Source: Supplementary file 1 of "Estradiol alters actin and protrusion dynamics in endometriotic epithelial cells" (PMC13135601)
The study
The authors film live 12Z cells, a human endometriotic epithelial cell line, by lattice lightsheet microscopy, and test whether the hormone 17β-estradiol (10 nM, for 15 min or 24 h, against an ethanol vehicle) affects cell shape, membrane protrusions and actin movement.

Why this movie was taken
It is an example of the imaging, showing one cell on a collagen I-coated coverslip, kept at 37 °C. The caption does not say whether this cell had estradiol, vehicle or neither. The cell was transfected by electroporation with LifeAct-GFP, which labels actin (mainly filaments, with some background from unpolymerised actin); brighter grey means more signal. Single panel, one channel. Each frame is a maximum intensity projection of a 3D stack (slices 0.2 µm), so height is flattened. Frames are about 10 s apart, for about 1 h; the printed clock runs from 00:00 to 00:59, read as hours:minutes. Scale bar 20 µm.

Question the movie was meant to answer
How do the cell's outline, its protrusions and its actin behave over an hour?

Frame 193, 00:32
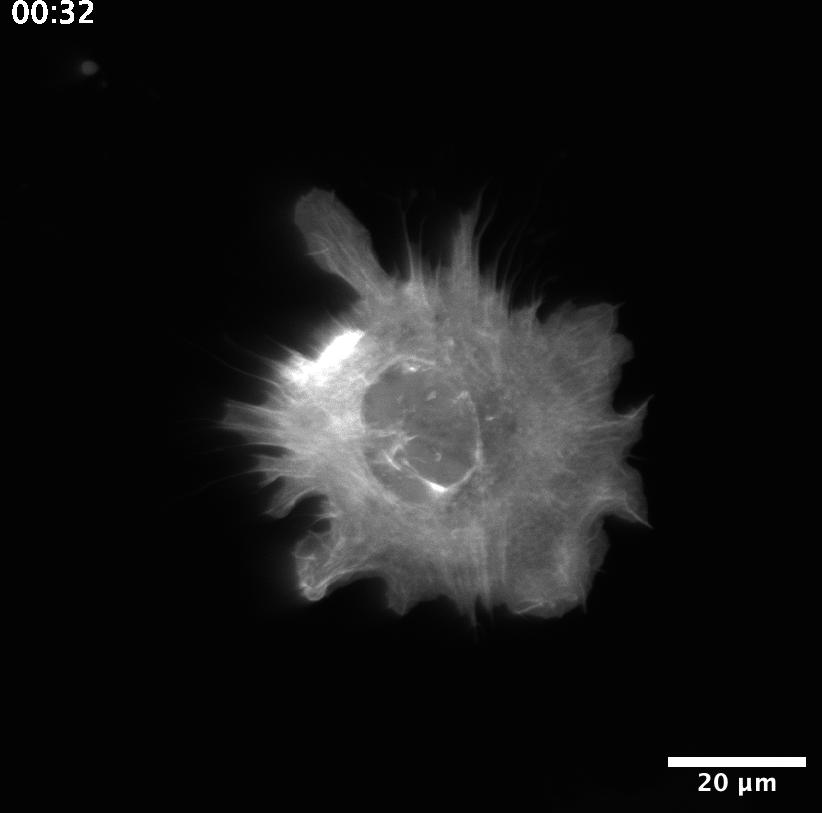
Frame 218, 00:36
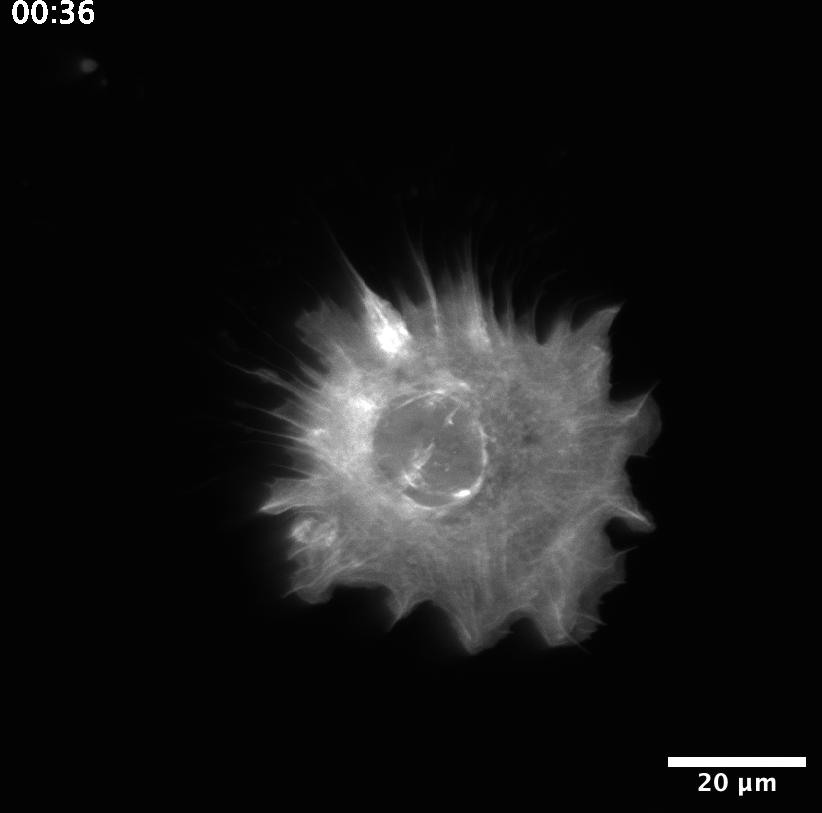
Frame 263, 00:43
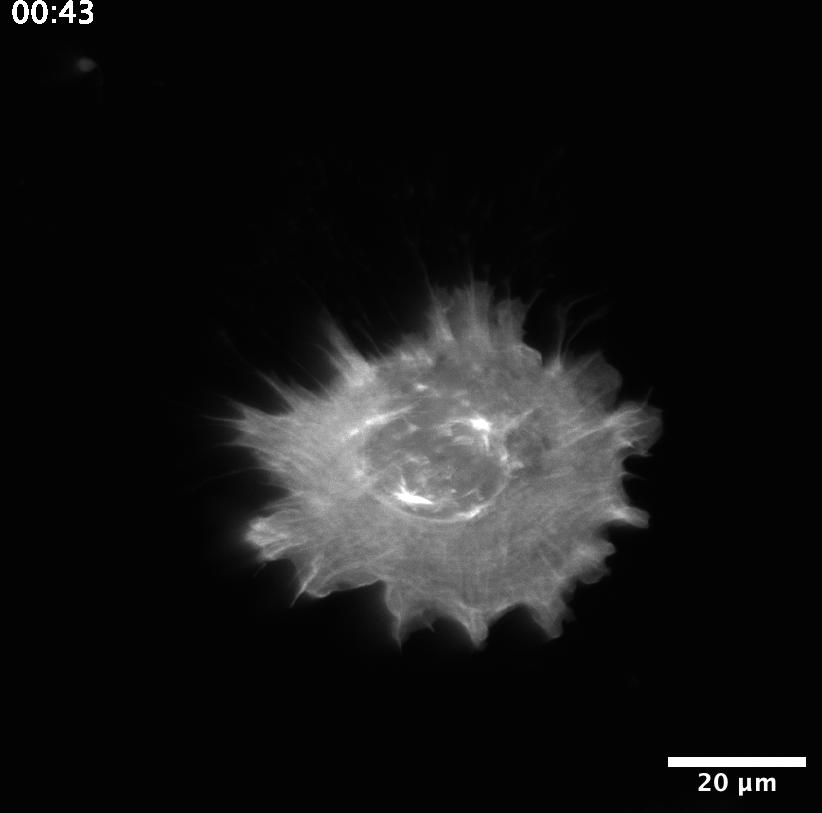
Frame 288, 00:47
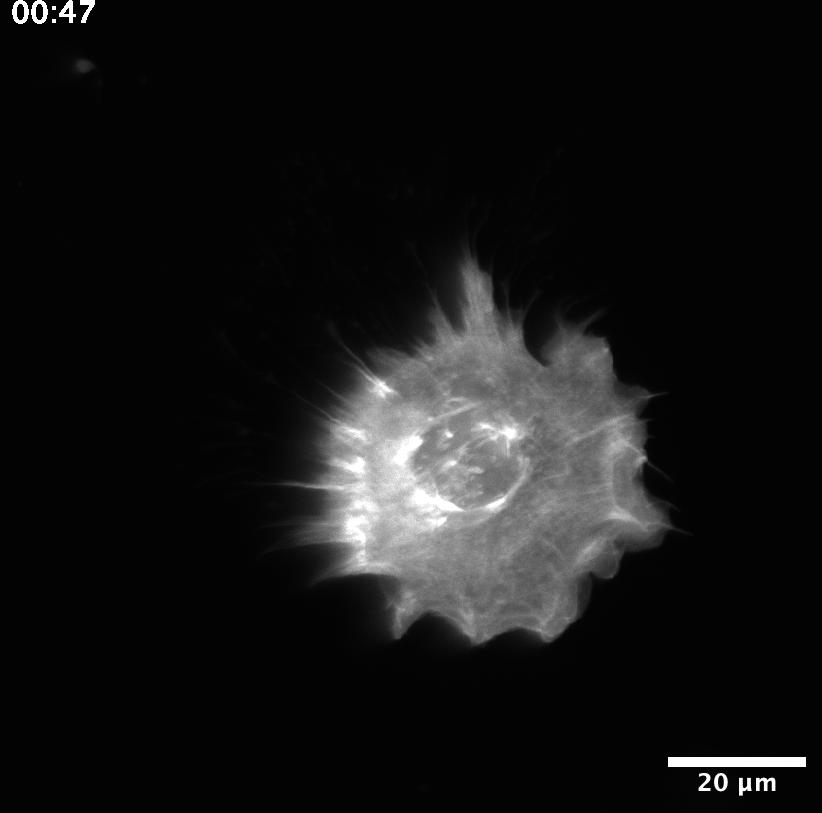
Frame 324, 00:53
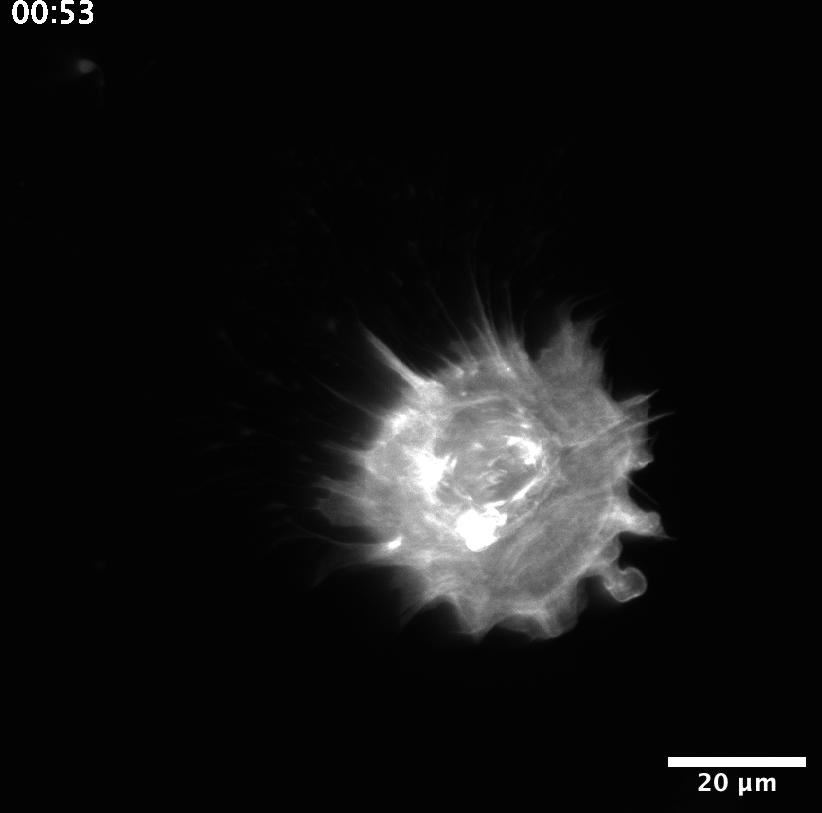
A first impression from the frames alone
The dense actin mass may grow from an actin cluster already at the nucleus, not from actin swept in from the rear. Seen: a small cluster of bundles lies over or under the lower-left nuclear area at 00:30-00:36, looks star-like around 00:39-00:41, becomes a bright bar at 00:42-00:46, and occupies the place where the dense mass stands from 00:47-00:49. Its sampled positions form a fairly smooth path that moves with the nuclear area. The margin patches of the retracting left side appear only around 00:46-00:47. Inference: the mass may have a nucleus-associated seed more than ten minutes older than the rear withdrawal, with local assembly or contraction enlarging it. This sharpens the summary's choice between packed rear actin and local assembly. Continuity is judged from frames about 100 s apart, so identity is not proven.

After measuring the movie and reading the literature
Late actin clump builds on older nuclear cluster
In the one cell filmed, a dense clump of actin behind the nucleus formed around a small actin cluster already there about eleven minutes earlier, but most of its swelling came while the cell's rear pulled in, partly by merging with new patches beside it.

What cannot be answered comes first: this is one clump in one withdrawal of one cell, treatment unknown, and neither the origin of the actin nor any motor or assembly factor was imaged.

A human endometriotic cell marked for actin spreads, then late in the hour pulls in its left side. A dense actin clump then stands at the lower-left border of the nucleus. Was it swept in from the rear, or did it grow from something already at the nucleus?

The older cluster is real and is the same object. Traced backward at every frame, the clump overlaps itself without a break to about frame 204, some eleven minutes before the rapid withdrawal; a second tracker agrees. Its bundles form a star, then fuse with a neighbouring bright arc into a bar. From 187 to 202 the match is by eye only. The 3D rendering of the same cell shows the bar as a ridge on the upper surface beside the nucleus, and a bulge rising at that ridge from frame 277.

The cluster did not simply keep growing. After a peak near 258 it lost 24-44% of its signal, by method, and resumed at 277-279 as the left edge sped up. Two further patches lit up beside it and merged with it by 288-296. The clump is an older seed plus new neighbours.

The large bright patch at the rear margin did not enter it: it moved inward in parallel, about 10-13 um behind, and faded. The cytoplasm between brightened, so diffuse inflow or compaction remains possible.

Some measurements go against a tie to the withdrawal. Clusters also grew earlier with no withdrawal, and the upper-left one fell while the edge moved fastest, recovering only later; so 1 of 2 rear-facing clusters grew in step with the edge. The single front-side cluster stayed flat, which argues against a uniform optical effect, though rounding of the cell surely adds.

The best reading (inference, a little better than even) is that contraction of the rear condenses actin, perhaps with local assembly, around bundles already at the nucleus.

The source paper does not describe this in the text read or in its five figures. Coalescence of actin above the nucleus into patches is known in MET-driven cancer cells, over hours, and myosin-driven gathering under the nucleus is known too. Here it is quick and passing: in the extra 3D frames the bulge largely flattens. That timing, in one cell, is all that is left as new.

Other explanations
1) Visible rear patches swept in whole. For: timing. Against: the main patch (1 of 1 followed) never reaches the clump. About 0.1. Diffuse inflow of rear actin is a part of the best reading and is not excluded.

2) The old cluster alone enlarges by its own assembly, independent of the rear. For: unbroken identity; earlier growth of clusters without withdrawal. Against: it shrank before the withdrawal, and new patches joined. About 0.15.

3) Mainly geometry: the cell and nucleus round up and the projection stacks actin. For: a hump rises at 290-324; area above threshold falls from 95k to 74k px and mean brightness rises from 113 to 133. Against: 1 of 1 front-side cluster stays flat. About 0.15; probably contributes.

4) Calcium-triggered actin rim (INF2). Against: one-sided, over ten minutes long, whereas the published response reverses within minutes (abstract). Under 0.05.

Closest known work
Nearest: PMC10576810 (opened, relevant passages): in cancer cells with overactive MET, actin cap fibres above the nucleus coalesce into large patches tied to the nucleus, with taller nuclei; seen live with LifeAct. Same: apical nuclear actin coalescing into a clump as the nucleus stands higher. Differs: patches mature over about 12 h and are stable; no link to a rear withdrawal. What is left as new: speed (3-8 min), coincidence with rear withdrawal, and later flattening, all in one cell.

PMC7877910 (opened, passages): myosin pulses gather cortical actin clusters into bundles under the nucleus. Same: actin gathering locally at the nucleus. Differs: lower side, ends as stress fibres.

Not opened, abstract/opening only: PMC5140269 and PMC12868199 (calcium/INF2 actin rim); PMC4598863 (contractile rear actin sheath); PMC6863396 (RhoA-driven rear retraction).

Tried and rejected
The first background-subtraction track gave no output and was replaced. Splitting signal into 'old bar' and 'outside' by moving the bar's mask gave nearly all the growth outside it (in bar 15.4k to 17.7k, outside 2.6k to 13.7k, frames 278-298), which goes against enlargement of the seed itself; but the mask match fell to 0.43-0.67 after frame 284 and saturation caps the bar, so it is not relied on. A rule that only rear-facing clusters grow was dropped as too wide. Upper-left values before about frame 264 are not a secure object. Total signal cannot separate import from assembly, because the clump's excess is only about 1% of cell signal. Edge-to-clump peaks before frame 282 jump between objects and are not used.

